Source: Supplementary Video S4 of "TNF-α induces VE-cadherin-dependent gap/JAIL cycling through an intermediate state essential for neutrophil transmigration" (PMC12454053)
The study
The authors treat confluent monolayers of human umbilical vein endothelial cells (HUVEC) with the inflammatory cytokine TNF-α, and examine cell shape, actin, the junction protein VE-cadherin, barrier function and transendothelial migration (TEM) of neutrophils.

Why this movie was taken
It examines neutrophils on HUVEC overexpressing VE-cadherin-EGFP from an adenovirus. Cells had 6 h of TNF-α (50 ng/ml); freshly isolated human neutrophils were then added in a flow chamber at 1 dyn/cm². Live spinning-disc imaging; the panels are labelled as a merge of VE-cadherin-EGFP (green) and brightfield. Neutrophils carry no stated fluorescent label, so would show only in brightfield. Two areas are shown side by side, each with a printed heading and its own mm:ss clock: left, a wider field (scale bar 25 µm; 01:20 to 18:10 in the first and last frames); right, a closer view (10 µm; 00:00 to 51:30). The arrow marks flow, upwards. Printed playback rate 20 frames/s; the interval between images is not stated.

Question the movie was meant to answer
How do neutrophils behave on this endothelium, and what does VE-cadherin at the junctions do meanwhile?

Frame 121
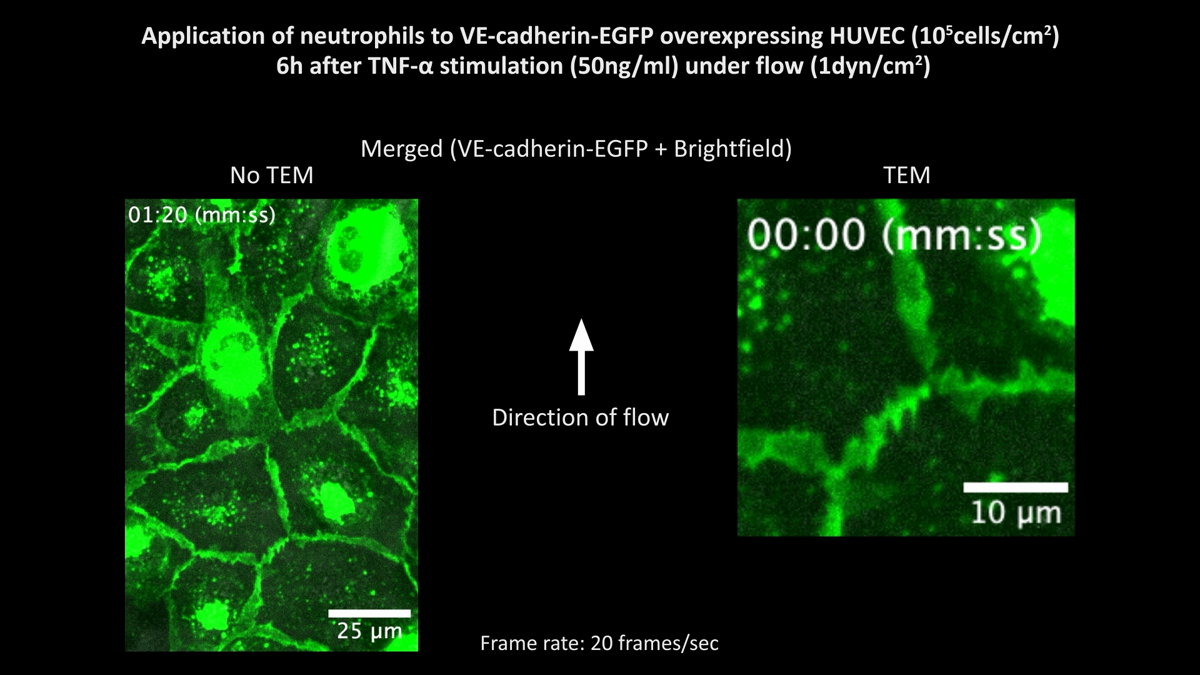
The endothelial monolayer is still closed, with VE-cadherin joining neighbouring cells along nearly every border. VE-cadherin binds its counterpart on the next cell and couples through catenins to actin, so each junction is both a barrier and a mechanical link. In inflamed endothelium generally, TNF-α induces E-selectin, ICAM-1 and chemokines; neutrophils then roll, arrest, crawl and often cross between cells, which requires VE-cadherin to move aside locally and then reseal. The experiment asks whether junctions loaded with extra VE-cadherin-EGFP still let neutrophils through. The view headed "TEM" is an enlargement of junctions inside the field headed "No TEM", since the borders match at the right scale, so the comparison is between neutrophil encounters at one site.

After 6 h of TNF-α, the wider field shows polygonal cells with unbroken outlines. Expression is uneven: a few cells are filled with reporter, and many carry perinuclear clusters and puncta, probably newly made protein in the secretory pathway plus endocytic vesicles. The closer view shows two junction forms. Some stretches are serrated, suggesting actin bundles pulling at the border; others are bands about 3 µm wide, resembling the VE-cadherin plaques that form elsewhere where lamellipodia overlap a neighbour. Two three-cell corners lie here, and the signal narrows at the upper one, though this does not show a gap. No neutrophil is recognisable yet in either view.

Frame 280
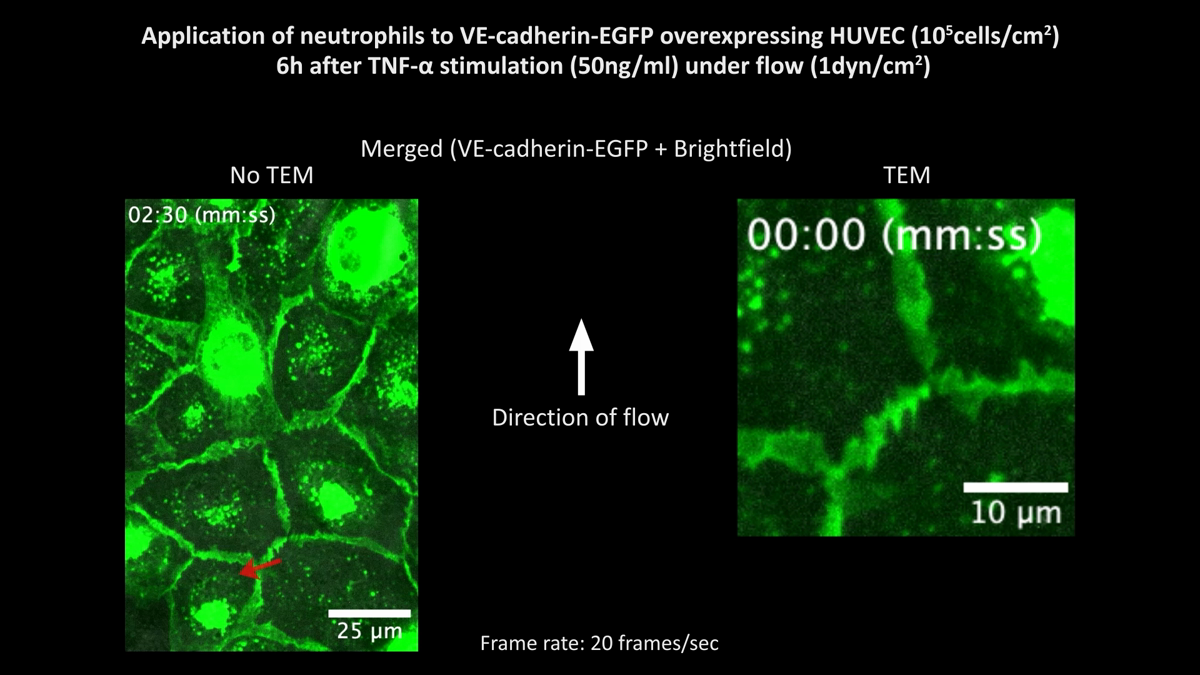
The endothelial barrier held over these 70 s: VE-cadherin keeps the same continuous outline in the wider field, and the serrated border at the lower three-cell corner stays in position, although single teeth are too fine to follow at this scale. VE-cadherin bonds and actin tension are probably near balance here, so molecules and fine teeth may turn over while the border as a whole stays put. No neutrophil has yet touched the junction, so nothing local is known to be acting on it.

An arrow added by the authors now points just inside an endothelial cell beside that corner, presumably marking a site to watch. No neutrophil body is recognisable there, and no junctional gap has opened, so neither arrest nor crawling can be claimed yet. The closer view remains at 00:00 and adds no new evidence.

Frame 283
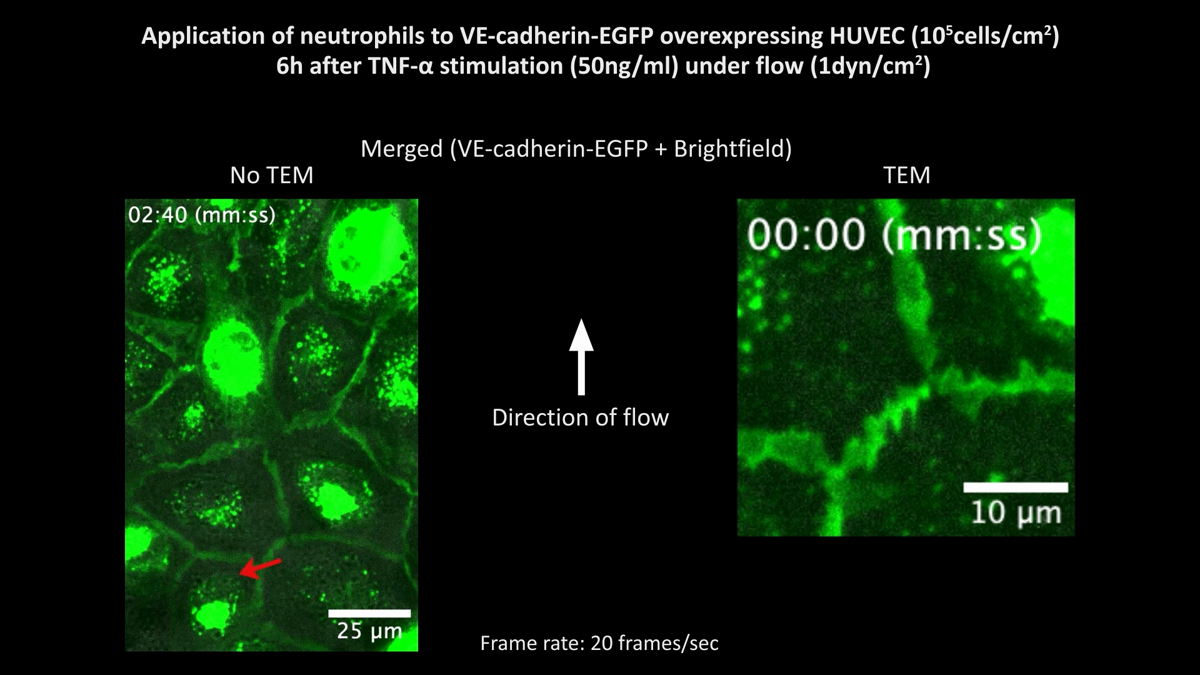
The junctions probably did not change in these 10 s, although VE-cadherin looks dimmer and blurred along almost every border. All the cells fade together, and the serrations near the marked corner lose their detail, while the perinuclear clusters stay bright and sharp. That pattern fits a focal plane moved slightly upward: endothelial cells are thin at their margins and thickest over the nucleus, so a higher plane misses the junctions and peripheral puncta but keeps the perinuclear vesicles.

Real loss of VE-cadherin by endocytosis or cleavage is unlikely to be this fast and uniform, and neutrophils displace it only locally, at the site of contact. The outlines remain traceable in their former positions, with no new gap between cells. The plane may have been raised to look for neutrophils on the apical surface, but none is clearly recognisable at the arrow. The closer view is still at 00:00.

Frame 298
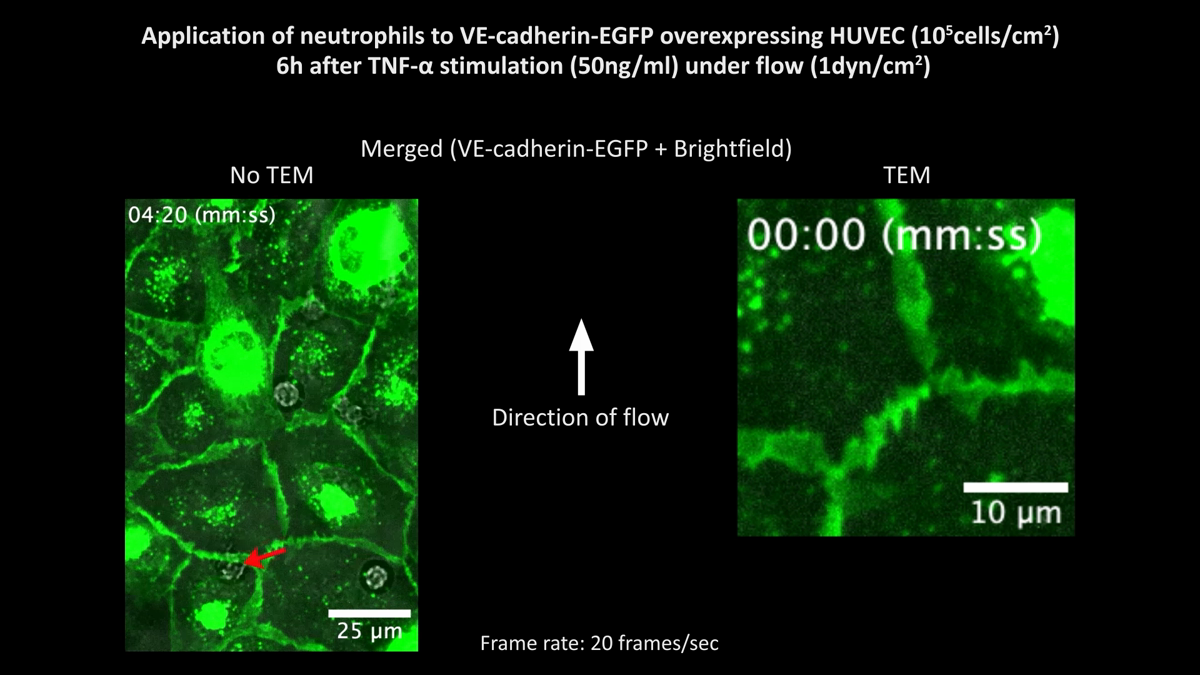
Neutrophils have now reached the inflamed monolayer and are being captured, with some rolling and others arresting. Between 03:40 and 04:00, one apparently the same cell travels downstream over the reporter-filled endothelial cell at about 1 µm/s, a speed that fits selectin-supported rolling. Another holds its place on a junction from 03:00, and a round one stays over the large endothelial cell beside the arrowed site from 03:50, consistent with firm integrin-mediated adhesion, probably to ICAM-1.

The arrowed neutrophil, present from 03:00, changes outline and shifts only 6–8 µm toward the nearby border in 80 s, which suggests crawling, although this direction is also roughly downstream. By 04:20 it looks fainter at the junction, perhaps because it has flattened.

VE-cadherin remains continuous there, so contact has not visibly opened the barrier. Junctions everywhere sharpened again by 03:40, supporting the earlier focus explanation. The TEM view still stands at 00:00.

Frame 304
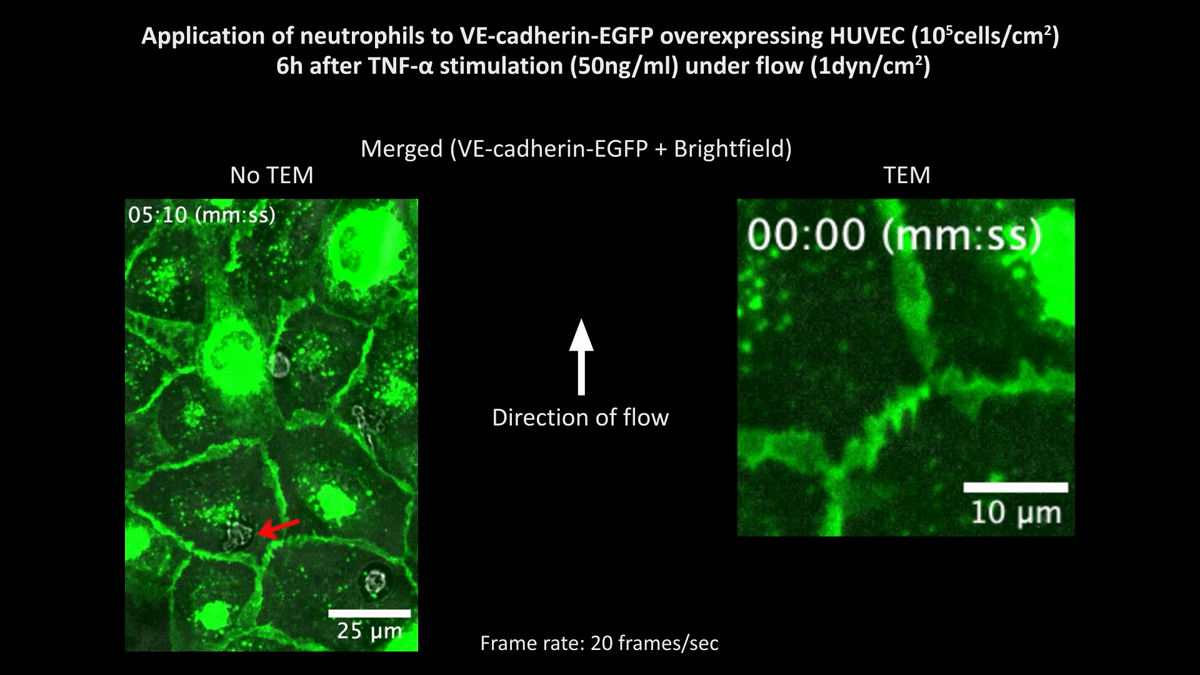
The arrowed neutrophil has crawled across the endothelial border without opening it, moving from one cell's apical surface onto its neighbour's. At 04:30 its outline lies on both sides of an unbroken VE-cadherin line, and by 04:40 it is mostly beyond it. It covers about 11 µm in 50 s and keeps changing outline, which fits integrin-based crawling driven by actin protrusion. No VE-cadherin gap appears during or after the crossing, so reaching a junction is not enough for passage. Extra VE-cadherin could be strengthening adhesion, but one cell without a control cannot show that.

The neutrophil on the right-hand junction stretches and shifts a few micrometres sideways and slightly upstream, so it is actively crawling rather than being pushed by flow. The one over the large lower-right cell stays put. A round neutrophil beside the reporter-filled cell is held less firmly, since it creeps about 9 µm downstream toward the border, by slow rolling or crawling. The TEM view remains at 00:00.

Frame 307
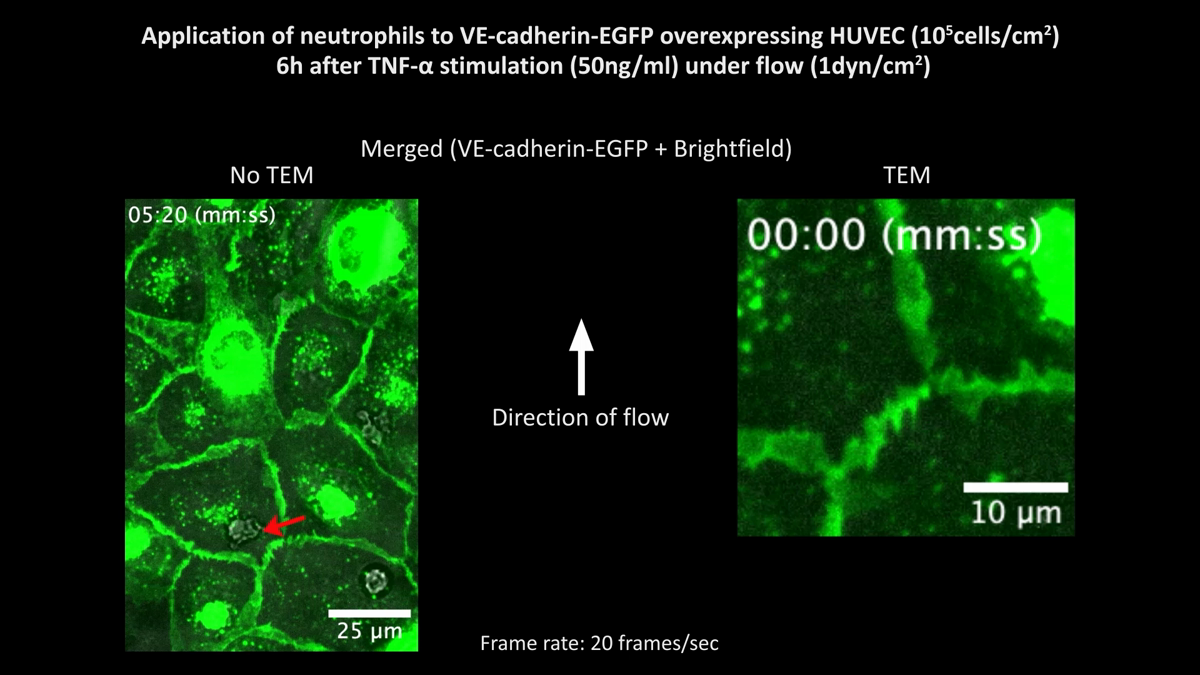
The neutrophils on this endothelium are held with very different strength. The round one beside the reporter-filled cell has left its place, and a fainter body now lies about 20 µm downstream along the same border. If it is the same cell, it moved at roughly 2 µm/s, which suggests that it was rolling on short-lived selectin bonds rather than firmly held by integrins. It could also have detached, with the fainter body being another cell. VE-cadherin shows no break where it had rested.

The arrowed neutrophil moves a further 2–3 µm over its new host cell, away from the border it crossed, so it is still searching rather than returning to that junction. The right-hand neutrophil shortens by drawing in its upstream extension and now sits mostly beside the junction, with VE-cadherin continuous there; this fits contraction of the rear during crawling. The lower-right cell remains in place. No passage is visible, and the TEM view is still at 00:00.

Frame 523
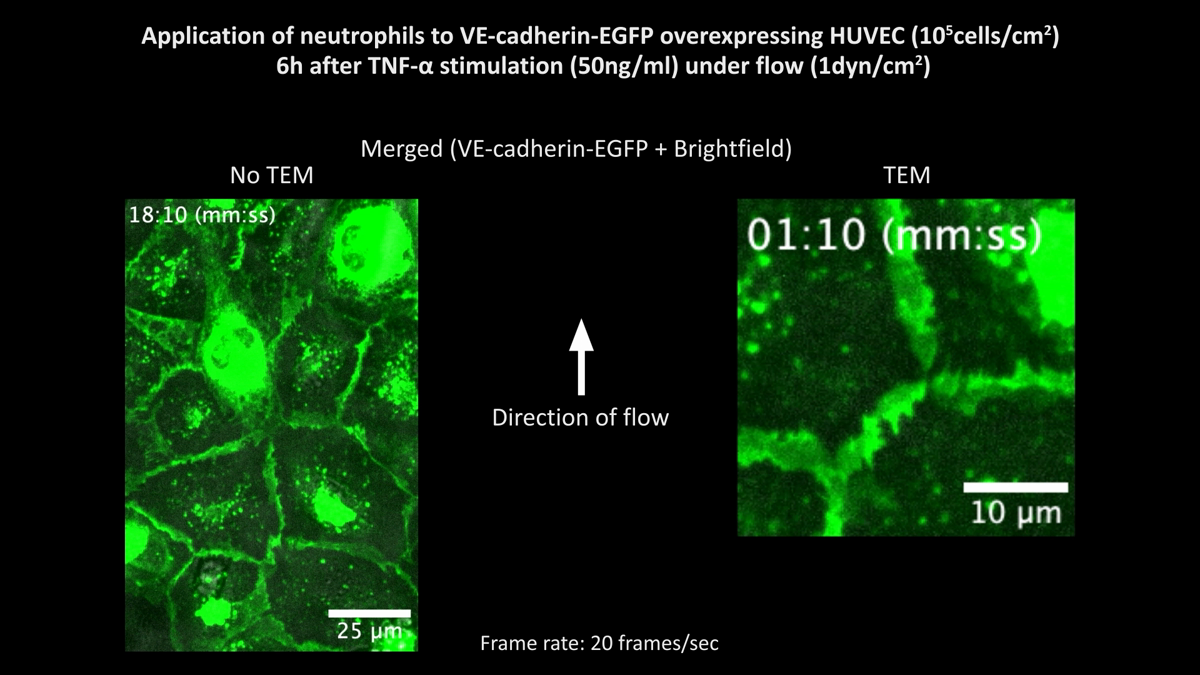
The arrowed neutrophil has kept crawling over the closed endothelium and left the field without crossing it. From 05:20 it follows the borders downstream, first beside and over the nearest one, straddles the next three-cell corner at about 09:00–09:50, then skirts the reporter-filled cell and reaches the field's edge by about 17:00. It covers roughly 100 µm net in 11.5 min, about 0.14 µm/s, while changing shape, which fits integrin-based crawling and is far slower than rolling. In other HUVEC work without flow, neutrophils also keep to cell borders, which may improve their search (PMC12091226). No new VE-cadherin gap is left along its path, so it probably stayed apical throughout. By 18:10 the other two neutrophils followed earlier have also gone, and one round body has arrived over the lower-left cell.

The TEM view has now started. Its clock runs 70 s behind the wider field's, so its 01:10 is 02:20 there, before neutrophils arrived. Over these 70 s, the fine serrations on the link between the two corners merge into fewer, coarser teeth, and a small VE-cadherin flap below the right-hand border shrinks. Pulling by actin and retraction of a small overlap between cells could explain this. The link stays continuous, so no passage has begun.

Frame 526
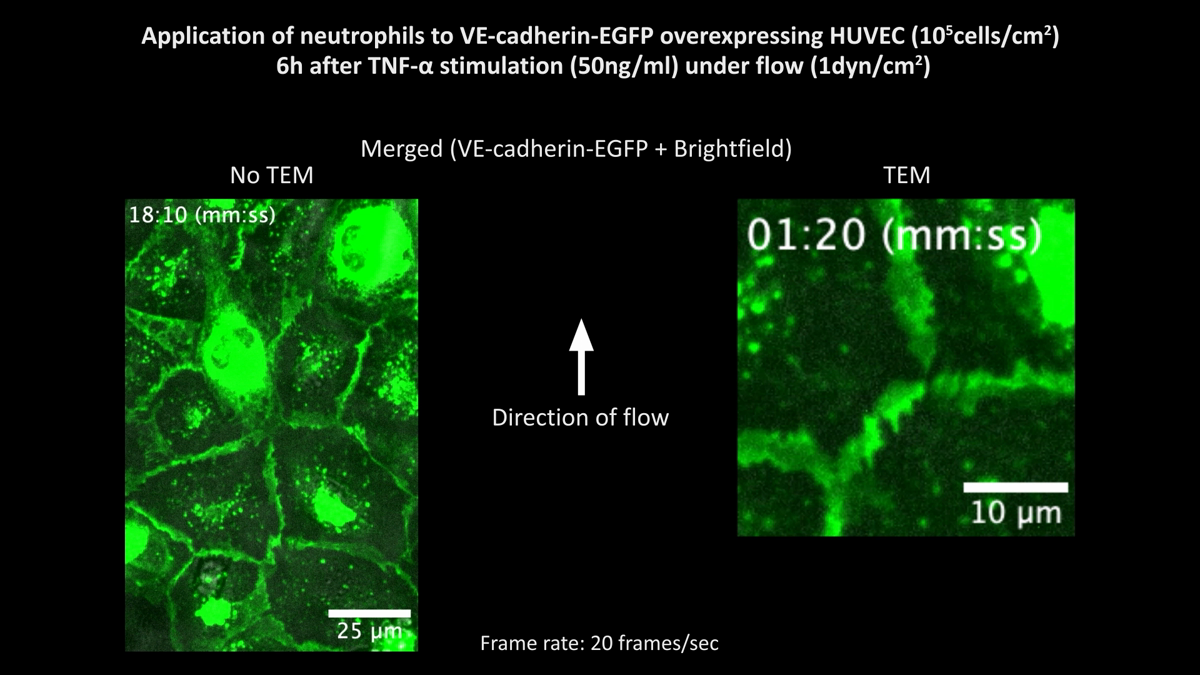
The junctions in the TEM view are mostly holding their shape over these 10 s, so the remodelling of the previous minute is not running away into a gap. The two coarse VE-cadherin teeth on the link between the corners keep their positions, which suggests that the actin attachments probably pulling on them last at least tens of seconds. The larger puncta on the left also stay put, so no fast vesicle transport is evident there.

The small VE-cadherin flap below the right-hand border looks narrower again, consistent with continued retraction of a cell overlap. This is only tentative, because the broad junction bands also look slightly dimmer and softer, which a small focus shift could cause.

VE-cadherin remains sparse at the upper three-cell corner, with no clear widening there. Such corners are often favoured crossing sites in other endothelia, but no neutrophil is recognisable here yet. The No TEM view stays at 18:10 and adds nothing new.

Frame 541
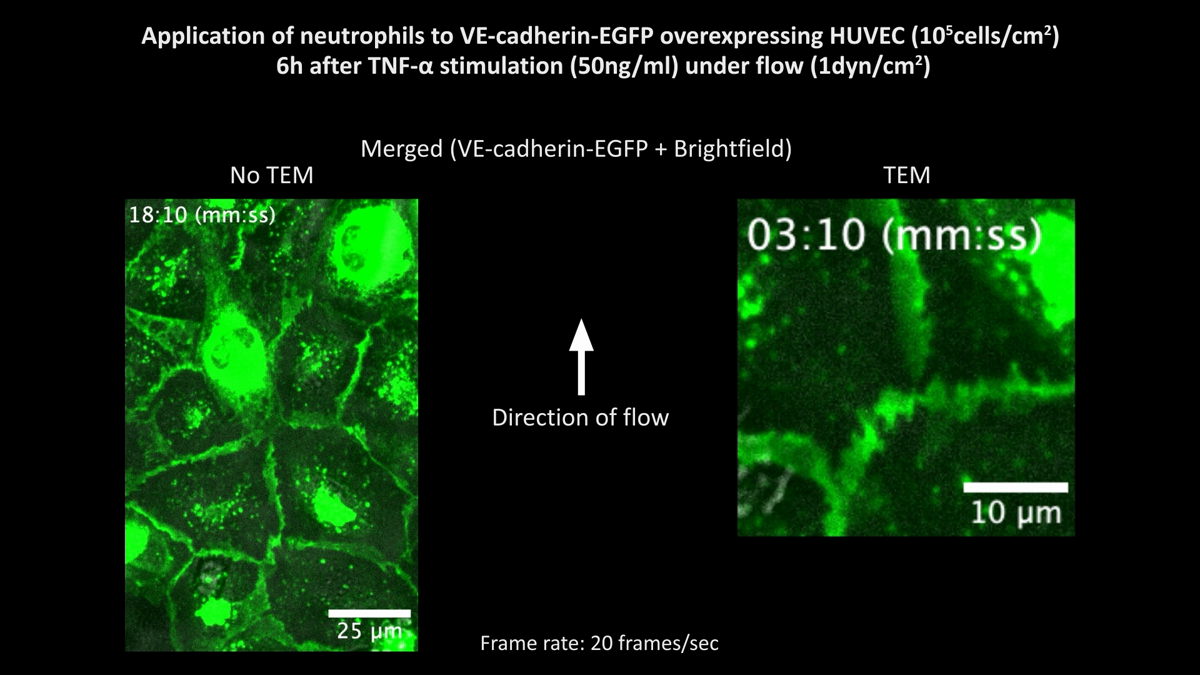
The arrowed neutrophil of the wider field is seen again here, enlarged, as it settles over the lower-left cell against the border that leads to the lower three-cell corner; 03:10 here is 04:20 there. A trace of it appears at 01:50, its outline is clear by 02:40, and by 03:10 its edge lies 2–3 µm nearer the corner. Its changing outline suggests attachment and crawling, probably on integrins bound to ICAM-1. Two rounder neutrophils pass the right-hand border and the cell below it at 02:30 and are gone by 02:40, so they were probably rolling.

The adjoining VE-cadherin band is still continuous but has changed from ragged to a smooth arch around this area. The smoothing shows by 02:10, when the neutrophil already sat on the cell but was barely in view, so contact may have caused it, or the border may have been relaxing by itself. Brightfield cannot show whether any part of the neutrophil has gone beneath the endothelium.

The link between the corners regains several sharp teeth, so its actin attachments are probably being rebuilt, with no gap. The overall dimming around 01:30–02:00 was probably focus, since perinuclear puncta stayed bright and the junctions recovered.

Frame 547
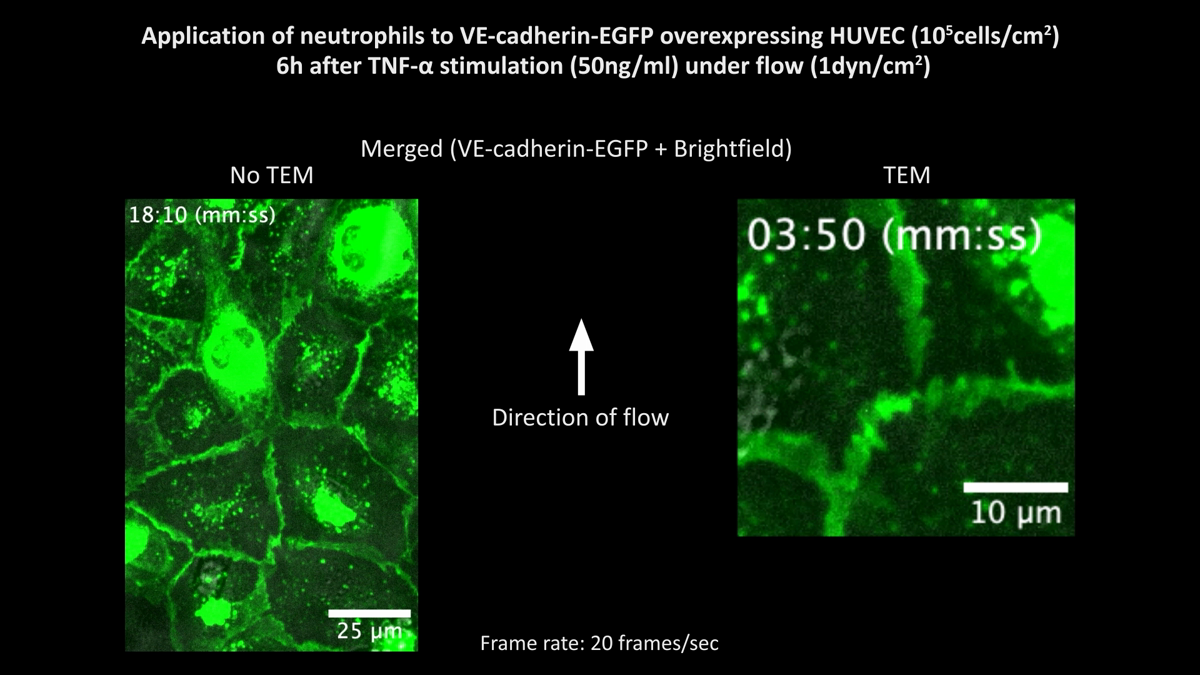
The neutrophil in the TEM view is crawling across the endothelial border without visibly opening it; this is the arrowed cell's crossing, already seen in the wider field at 04:30–04:40, now at higher magnification. Its outline lies on both sides of the VE-cadherin band at 03:20, and by 03:50 it is over the neighbouring cell, elongated and shifted about 10 µm downstream. Roughly 0.25 µm/s with changing shape fits integrin-based crawling, although flow may bias the direction. It probably stayed on the apical surface: a crossing within about 20 s leaves no gap in the visible band, and the part of the contact outside this view shows no gap in the wider field either.

The VE-cadherin arch stays smooth after the neutrophil leaves, so that shape does not need continued contact. At the lower three-cell corner the notch fills slightly, while teeth on the link rearrange, probably reflecting ongoing actin pulling and cell overlap. The neutrophil has passed neither three-cell corner, and no TEM has been seen yet.

